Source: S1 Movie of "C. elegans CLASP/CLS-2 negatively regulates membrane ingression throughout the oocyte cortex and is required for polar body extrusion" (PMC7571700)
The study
The authors film live C. elegans oocytes during meiosis I, the division in which a spindle without centrosomes separates homologous chromosomes and half are discarded into a small polar body. They ask how spindle structure relates to the contractile ring that pinches off the polar body, comparing control oocytes with oocytes lacking CLS-2 (a CLASP family microtubule-stabilising protein), KLP-18 or MEI-1.

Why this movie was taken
It is part of the basic description of CLS-2 before its loss is studied. It shows one control oocyte, cut out of the mother (ex utero), expressing CLS-2::GFP (green) and the histone marker mCherry::H2B (magenta, chromosomes). Left: the two-colour overlay. Right: the same field in greyscale, apparently CLS-2::GFP alone (not stated). Each frame is a maximum projection of a spinning disk confocal stack with 1 µm spacing; the methods give one stack every 10 s, so 50 frames should cover about 8 min. Playback is 10 frames per second. No clock or scale bar is visible in the frames supplied.

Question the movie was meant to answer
Where is CLS-2 in the oocyte during meiosis I, and does its distribution change over time?

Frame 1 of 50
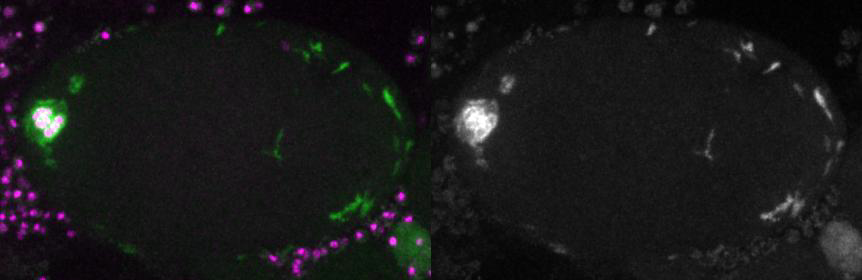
This is a fertilised-stage *C. elegans* oocyte dividing without centrosomes. Six bivalents, each a pair of homologous chromosomes, are captured by microtubules that organise around the chromatin, and the small spindle then lies close to the cortex so that one chromosome set can be discarded in a tiny polar body. CLS-2, like other CLASPs, is expected to favour microtubule growth and stability. In earlier work it is recruited with BUB-1 and HCP-1/2 to cup-shaped kinetochores and to rod-like "linear elements", and appears between the chromosomes in anaphase. The movie asks whether and when CLS-2 moves between such sites.

The oocyte is probably in prometaphase or early metaphase I: its H2B-marked chromosomes sit in a compact, irregular cluster at one end, neither aligned in one clean row nor clearly separated into two sets. CLS-2 is strongest on and around these chromosomes, with a weaker halo that probably marks the spindle region and a few patches beside it. Away from the spindle, CLS-2 forms rods and clumps, mostly around the opposite end; the branched one that looks internal could be cortical, because depth is projected. Their shape fits linear elements. The small H2B-positive bodies outside are probably sperm nuclei released during dissection.

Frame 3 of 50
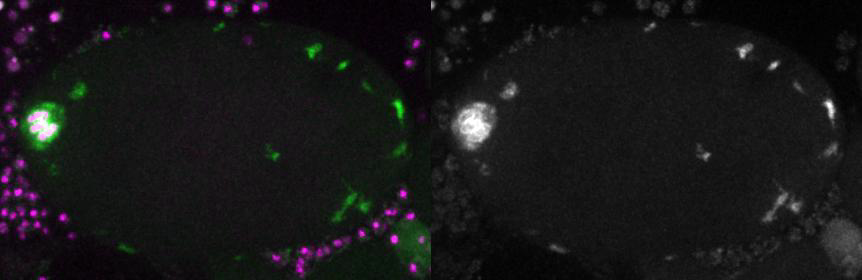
Over these roughly 20 s the spindle is still rearranging its chromosomes, and there is no sign of segregation. The H2B-marked bivalents shift from a rounded group beside a bar to several short rods lying more nearly parallel. Spindle microtubules are probably turning and orienting the bivalents toward metaphase alignment, although a tilt of the whole spindle could look similar in projection. CLS-2 stays concentrated around the chromosomes and in the surrounding halo, with little change in total, so this rearrangement occurs without a visible change in where the spindle holds it.

The CLS-2 assemblies outside are more changeable. The thin branched one becomes a compact clump, a loose pair near the cortex draws together, and the large cluster at the far end spreads into different arms. They are therefore not rigid rods: their parts probably bend, cluster or exchange material, perhaps pushed by cytoplasmic or cortical movement, with changing orientation contributing. Of the patches beside the spindle, the brighter one stays separate. The fainter one starts with a faint bridge to the halo and loses it within 10 s, so contact with the spindle can be reversible.

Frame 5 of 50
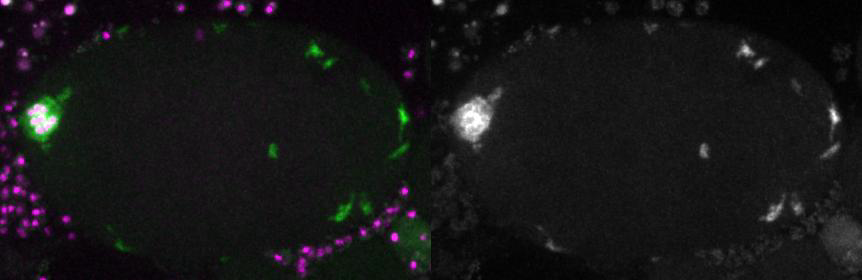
The spindle now appears to be gathering in nearby CLS-2 assemblies. The larger patch beside it changes from a rounded clump to a rod pointing at the spindle, then meets the edge of the halo. The fainter patch on the other side closes in too, most of its approach coming in the last 10 s. Contact could be overlap in depth, and fusion is not yet shown.

Because the two come from different sides, while the distant assemblies make no comparable move toward the spindle, a one-way drift of cytoplasm is an unlikely cause. Spindle microtubules probably reach these neighbours and draw them in, perhaps by a minus-end motor such as dynein; local cortical flow remains possible.

Farther away, two rods at the opposite end briefly seem to link end to end and then separate, so such contacts can be reversible. The bivalents still shift as short rods within the CLS-2-rich spindle, without segregating.

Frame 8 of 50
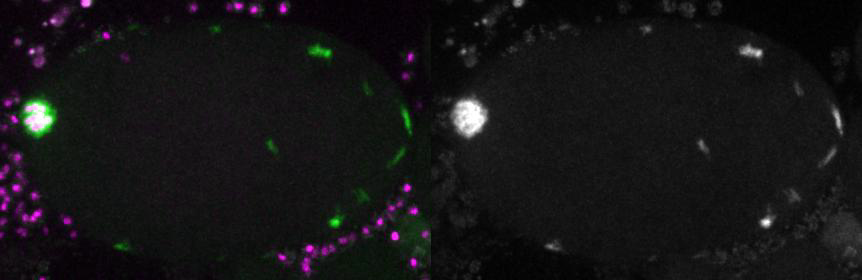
The spindle takes up its neighbouring CLS-2 assemblies. About 10 s after contact, both patches form spikes continuous with the CLS-2 halo. These shorten to bumps over the next 10 s and are then lost in a smooth, round outline. Nothing reappears outside, which makes fusion more likely than overlap in depth; such assemblies are known to fuse and fragment near the spindle (PMC10569601). Spindle microtubules probably reel the material in, although an assembly that breaks up at the spindle edge would leave a similar picture.

The spindle also compacts. Its CLS-2-marked area shrinks by about a quarter and its CLS-2 becomes correspondingly denser, while the bivalents pack more tightly. The summed CLS-2 signal does not rise, and falls by nearly a tenth even with the patches counted, so concentration of existing CLS-2 explains the brightening and recruitment from the cytoplasm is not needed. A turn in projection or clipped bright areas could hide a small change. The bivalents remain one group, so anaphase has not begun.

The distant assemblies stay where they are, although one pair merges and a branched cluster shrinks to a bright spot. Uptake therefore seems limited to the spindle's reach, while clustering also occurs without it.

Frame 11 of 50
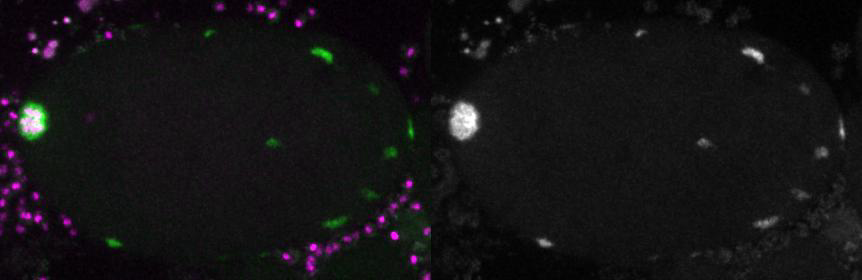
The spindle has finished taking in its neighbouring assemblies, and now reshapes against the cortex while beginning to lose CLS-2. Nothing has re-emerged beside it for another 30 s, which supports fusion. The CLS-2 outline goes from round to a smooth oval, narrower perpendicular to the cortex, and moves slightly closer to it. Spindle shortening or a turn would both fit, perhaps with motor-driven pulling toward the cortex. The summed CLS-2 signal falls by about a fifth, more than the roughly 5% dimming of the cytoplasm, so bleaching is not enough to explain it. Loss of spindle microtubules or release of CLS-2 could contribute, and so could overlap in projection as the spindle narrows. The bivalents pack into a notched mass that never opens into two sets, so this is still before anaphase.

The distant assemblies remain changeable but keep their total signal. The bright spot seen last time re-extends into branches and then a rod along the cortex, so its shrinkage was reversible. A neighbouring rod at the far end rounds up, while the longest cortical rod thins, by disassembly or turning.

A faint H2B-positive body without CLS-2 travels several micrometres near the spindle. It is probably a sperm crawling over the oocyte, not a lost chromosome.

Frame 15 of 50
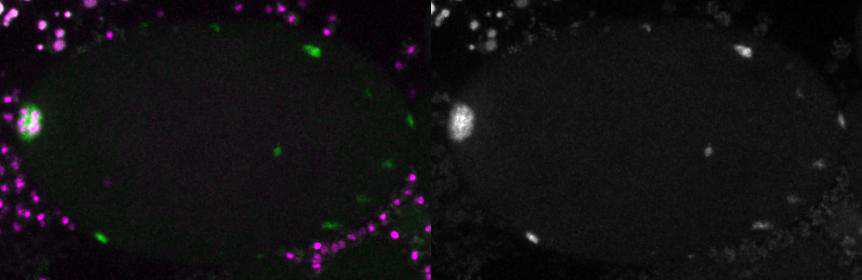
The spindle is entering anaphase I: homologous chromosomes begin to separate. The H2B-marked mass stays notched for the first 20 s, opens at its centre about 10 s later, and now forms two roughly parallel rows, one nearer the cortex. Separase has probably cut the cohesin joining the homologs. The separation axis points at the cortex, as needed to discard one set, so the earlier compaction was probably shortening and turning of the spindle before anaphase.

CLS-2 lines the gap as it opens, while still surrounding the chromosomes. It holds its level there but drops on the chromosomes and in the halo, and the spindle as a whole loses about a third of its CLS-2. In earlier work CLS-2 leaves the cup-like kinetochores as they disassemble and appears between the sets, where it helps build microtubules that push them apart (PMC5684144). Whether it moved into this gap or was exposed as the homologs parted is unresolved here.

The distant assemblies also shrink and dim, losing over a third of their signal, nearly all in the last 30 s, although the brightest persist. Spindle and assemblies thus shed CLS-2 together, perhaps as cell-cycle kinase activity falls; the cytoplasm dims far less, so bleaching plays little part.

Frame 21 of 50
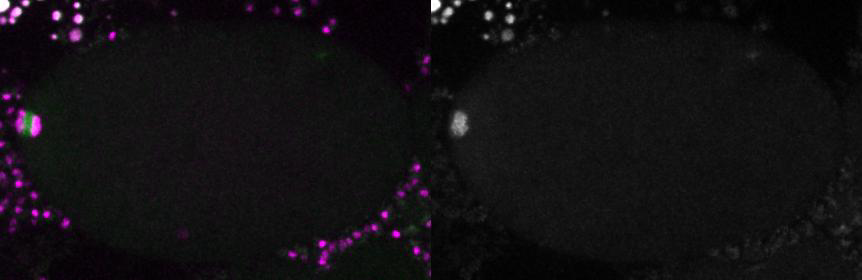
The oocyte is in anaphase I, and it sheds most of its CLS-2 from the spindle and all distant assemblies, keeping a smaller pool between the separating chromosomes. The two H2B-marked sets become distinct parallel plates that move slightly farther apart, with a CLS-2 band filling the gap. The outer CLS-2 halo shrinks away over the first 30 s or so. By 60 s the spindle has lost about two thirds of its summed CLS-2, while the band in the gap dims by only about a third. There CLS-2 probably supports microtubules that push the plates apart.

As the halo collapses, a diffuse CLS-2 haze appears in the cytoplasm beside the spindle, strongest about 30 s into this interval and then weakening. It grows while the spindle dims, so it is not glare; CLS-2 is probably being released and spreading away.

The small assemblies fade first; the largest cluster and the rod nearest the spindle hold out longer, but only a faint trace of the cluster remains after 60 s. They fade in place, without travelling to the spindle, and the cytoplasm barely dims, so bleaching cannot explain it. Linear elements are also reported to vanish by the start of anaphase B (PMC10569601). A cell-wide signal, probably falling Cdk1 activity with phosphatase action, could act on spindle and assemblies alike.

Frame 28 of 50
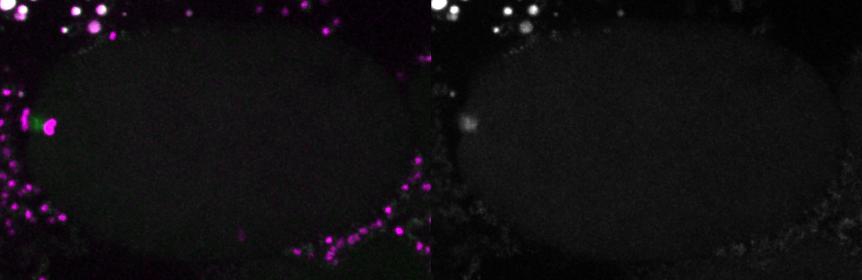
The oocyte is in late anaphase I: its spindle elongates and drives the homolog sets apart, while CLS-2 stays confined between them. The centre-to-centre distance between sets grows by about two thirds over 70 s, at a fairly even pace with a brief pause near the end. The inner set does most of the moving, going deeper into the oocyte, while the outer set shifts only slightly inward. CLS-2 fills the widening gap with no caps on the outward faces of the chromosomes, as expected if microtubules push from between the sets (PMC5684144).

The oocyte's edge, outlined by its faint cytoplasmic CLS-2, draws inward beside the spindle, so the outer set ends on or just beyond that edge. This is probably the start of a polar body bud, although no membrane marker confirms it.

CLS-2 holds fairly steady for the first 30 s, then dims by about two thirds and narrows over the last 40 s. The cytoplasm keeps its level, so bleaching is not the cause; stretching, microtubule loss and CLS-2 release could each contribute. A contractile ring may also be squeezing this region. The inner chromosomes compact into a notched clump and the outer ones thin into a bar. No distant CLS-2 assembly re-forms.

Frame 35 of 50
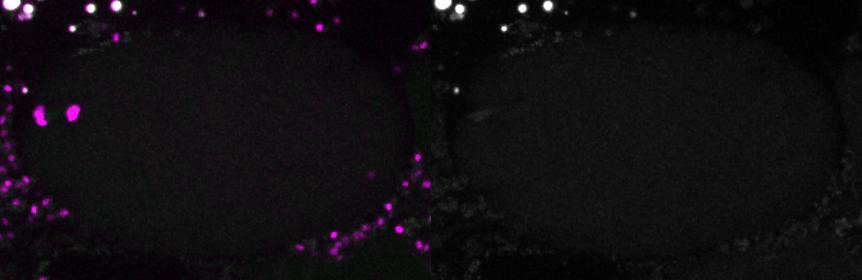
The oocyte is finishing homolog separation and dissolving the CLS-2-rich central spindle, while the outer chromosomes sit in an inward dent of the oocyte's edge. The gap between the H2B-marked sets widens by about another quarter over 70 s. CLS-2 meanwhile fades from a broad patch to a faint, thin strand along the spindle axis, retaining roughly an eighth of its level midway between the sets. The chromosomes stay bright and the cytoplasm dims little, so general dimming is a poor explanation; stretching, microtubule loss and CLS-2 release probably combine. A contractile ring could bundle the microtubules into such a strand, but this remains a guess.

After about 20–30 s the outer set moves inward too, and in the last 30 s the spindle axis swings by nearly 30°. The edge of the CLS-2-containing cytoplasm dents inward with it, and the outward face of the set remains against the dark exterior, so the set is not sinking back into open cytoplasm. In another control oocyte of this study, one with a membrane marker, the outer set is likewise carried inward as the membrane folds in around it. Polar body formation is therefore probably under way, though a completed cut is not shown.

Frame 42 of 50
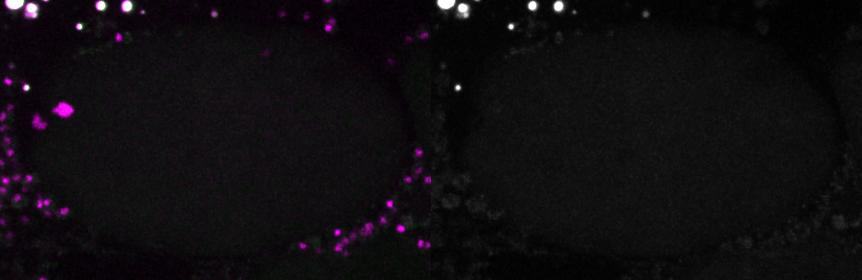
The oocyte has finished separating its homologs, its CLS-2-rich central spindle has disassembled, and its cytoplasm is closing off from the outer set. The remaining CLS-2 strand fades beyond detection within about 20–40 s, and the distance between the H2B-marked sets plateaus. A dark wedge, lacking cytoplasmic CLS-2, opens beside the fading strand and cuts in between the sets. By the end the outer set lies in a zone as dark as the exterior, while the inner set keeps the full cytoplasmic background. This fits a polar body furrow closing behind the outer set: in a control oocyte of this study with a membrane marker, membrane gathers between the sets at this stage. Final separation is unproven here.

In the last 10 s the sets move closer by roughly a fifth while their axis swings about 30°, one set going each way. Neighbouring bodies barely move, so this is not sample drift. The sets have probably lost a stiff microtubule link and follow local cortical movement, though tilting in depth could shorten the projected distance.

The outer set dims and breaks into smaller lumps, while the inner set stays bright and becomes broader. Bleaching would not pick one set, so the outer chromosomes have probably shifted in depth or begun to change compaction. CLS-2 builds no visible new spindle around the inner set yet.

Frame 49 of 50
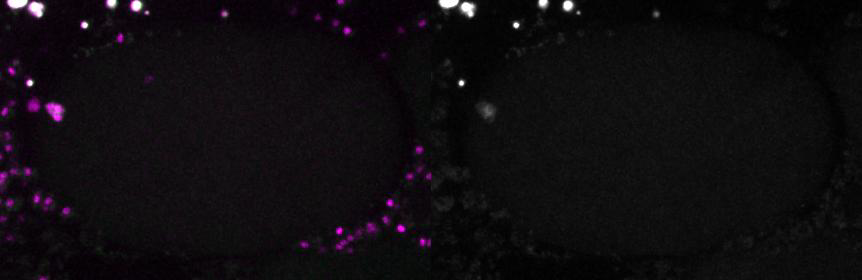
The oocyte starts reloading CLS-2 onto the chromosomes it keeps, probably in preparation for meiosis II. CLS-2 is absent from the inner H2B-marked set for the first 10 s, appears as a faint haze over the next 10–20 s, and then brightens steadily, overlapping the chromosomes. Kinetochores are probably reassembling with BUB-1 and HCP-1/2 as Cdk1 activity rises again, although early spindle microtubules could also hold CLS-2 there. The inner set becomes lumpier, perhaps as individual chromosomes loosen from one another.

The outer set gains no detectable CLS-2. It rounds up and stays in the dark zone beyond the cytoplasm, where the CLS-2 background is as low as outside the oocyte, strengthening the case for a polar body cut off from the oocyte's CLS-2 supply. The two sets draw about a quarter closer over the first 30 s as the inner one moves back toward the cortex, and their axis swings by about 40° in all, so they probably have no rigid link.

Distant CLS-2 assemblies have not returned, so reloading begins at the chromosomes. In earlier work CLS-2 likewise returns to chromosomes in meiosis II without linear elements (PMC10569601).

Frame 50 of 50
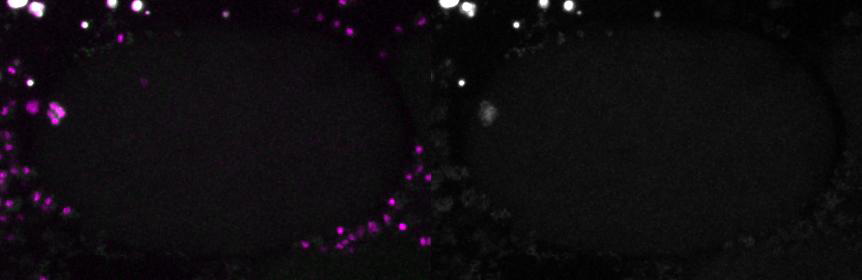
The oocyte ends the movie with its retained chromosomes loosening from one another within a small CLS-2-rich zone. In the last 10 s the inner H2B-marked set goes from a packed, lumpy mass to a ring of lumps around a less H2B-dense centre. The chromosomes are probably separating individually before meiosis II, although a ring-shaped set turning to face the viewer would look similar, and one frame cannot decide.

CLS-2 covers the whole set, including the centre where H2B is weak. It is therefore probably not only on chromatin: kinetochores facing inward or new microtubules among the chromosomes could hold it, but no bipolar spindle is visible. The outer set stays round and without CLS-2, as expected of a polar body.

Across the movie, most CLS-2 leaves the spindle and every distant assembly around anaphase onset. A smaller pool persists between the separating homologs, disperses late in anaphase, and CLS-2 then reloads only on the retained set.

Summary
The oocyte segregates homologs on a small acentrosomal spindle beside the cortex, and CLS-2 changes sites and amount as it does so. Times assume 10 s per frame.

From 0 to 70 s, CLS-2 surrounds the bivalents and also forms rod-like and branched assemblies elsewhere, which change shape and cluster. The spindle takes up two neighbouring assemblies by about 70 s as it compacts, without a rise in its summed CLS-2. That sum then falls by roughly 80% up to 200 s. Homologs separate by about 140 s, with CLS-2 between them. The distant assemblies dim from about 120 s and are nearly gone by 200 s, while a CLS-2 haze spreads briefly beside the spindle. Falling Cdk1 activity probably releases CLS-2 from both.

From 200 to 340 s the sets move apart with CLS-2 only between them, as expected if microtubules there push them outward. CLS-2 holds until about 230 s, thins to a strand by 340 s and is undetectable by about 380 s. Meanwhile the oocyte's edge draws in around the outer set, a CLS-2-free wedge cuts between the sets, and from about 400 s the outer set lies beyond the cytoplasm. From 430–440 s CLS-2 reappears on the inner, retained set, probably as meiosis II begins, while the outer set stays unlabelled. Polar body formation is very likely, but no membrane marker shows completion.

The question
The movie answers clearly that CLS-2 distribution changes, and partly where CLS-2 sits. CLS-2 lies around the chromosomes and in distant assemblies before anaphase (frames 1–11), enters or becomes exposed in the opening gap (frame 15), is confined between the separating sets at a much lower total (frames 21–28), fades to a strand (frame 35), disappears (by about frame 39) and returns on the retained set (frames 44–50).

The distant assemblies fit linear elements. Kinetochore cups cannot be distinguished from nearby spindle microtubules in these projections, and no kinetochore or tubulin marker is present. Whether the CLS-2 between the sets comes from kinetochores, from spindle microtubules or through the cytoplasm is also unresolved. This is one oocyte, without CLS-2 loss, so function is not tested.

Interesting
1. The spindle absorbs two nearby CLS-2 assemblies (frames 5–8), while distant ones stay put. Microtubules may reel them in, perhaps through dynein. Uptake is fairly certain, and such assemblies are known to fuse near the spindle (PMC10569601); the mechanism is a guess. Imaging tubulin with CLS-2, acute dynein inhibition and photoconversion of one assembly would test it.

2. The distant assemblies disappear in place around anaphase onset, the smaller ones first, just as the spindle sheds most of its own CLS-2 and only the pool between the homologs persists (frames 11–21). One cell-wide signal may act on both, with the central spindle protected or resupplied. Loss is certain and too large for bleaching; the cause is inferred. Partial Cdk1 inhibition, phosphatase depletion and a Cdk1 activity reporter would test it.

3. Only the retained chromosomes regain CLS-2 (frames 44–50). The outer set by then lies where cytoplasmic CLS-2 is as low as outside the oocyte, so it may be cut off from the supply; it may also lack rebuilt kinetochores. The asymmetry is clear here; its cause is not. A membrane marker, BUB-1 imaging and oocytes in which extrusion fails would separate these: if isolation is the cause, both sets should then reload.

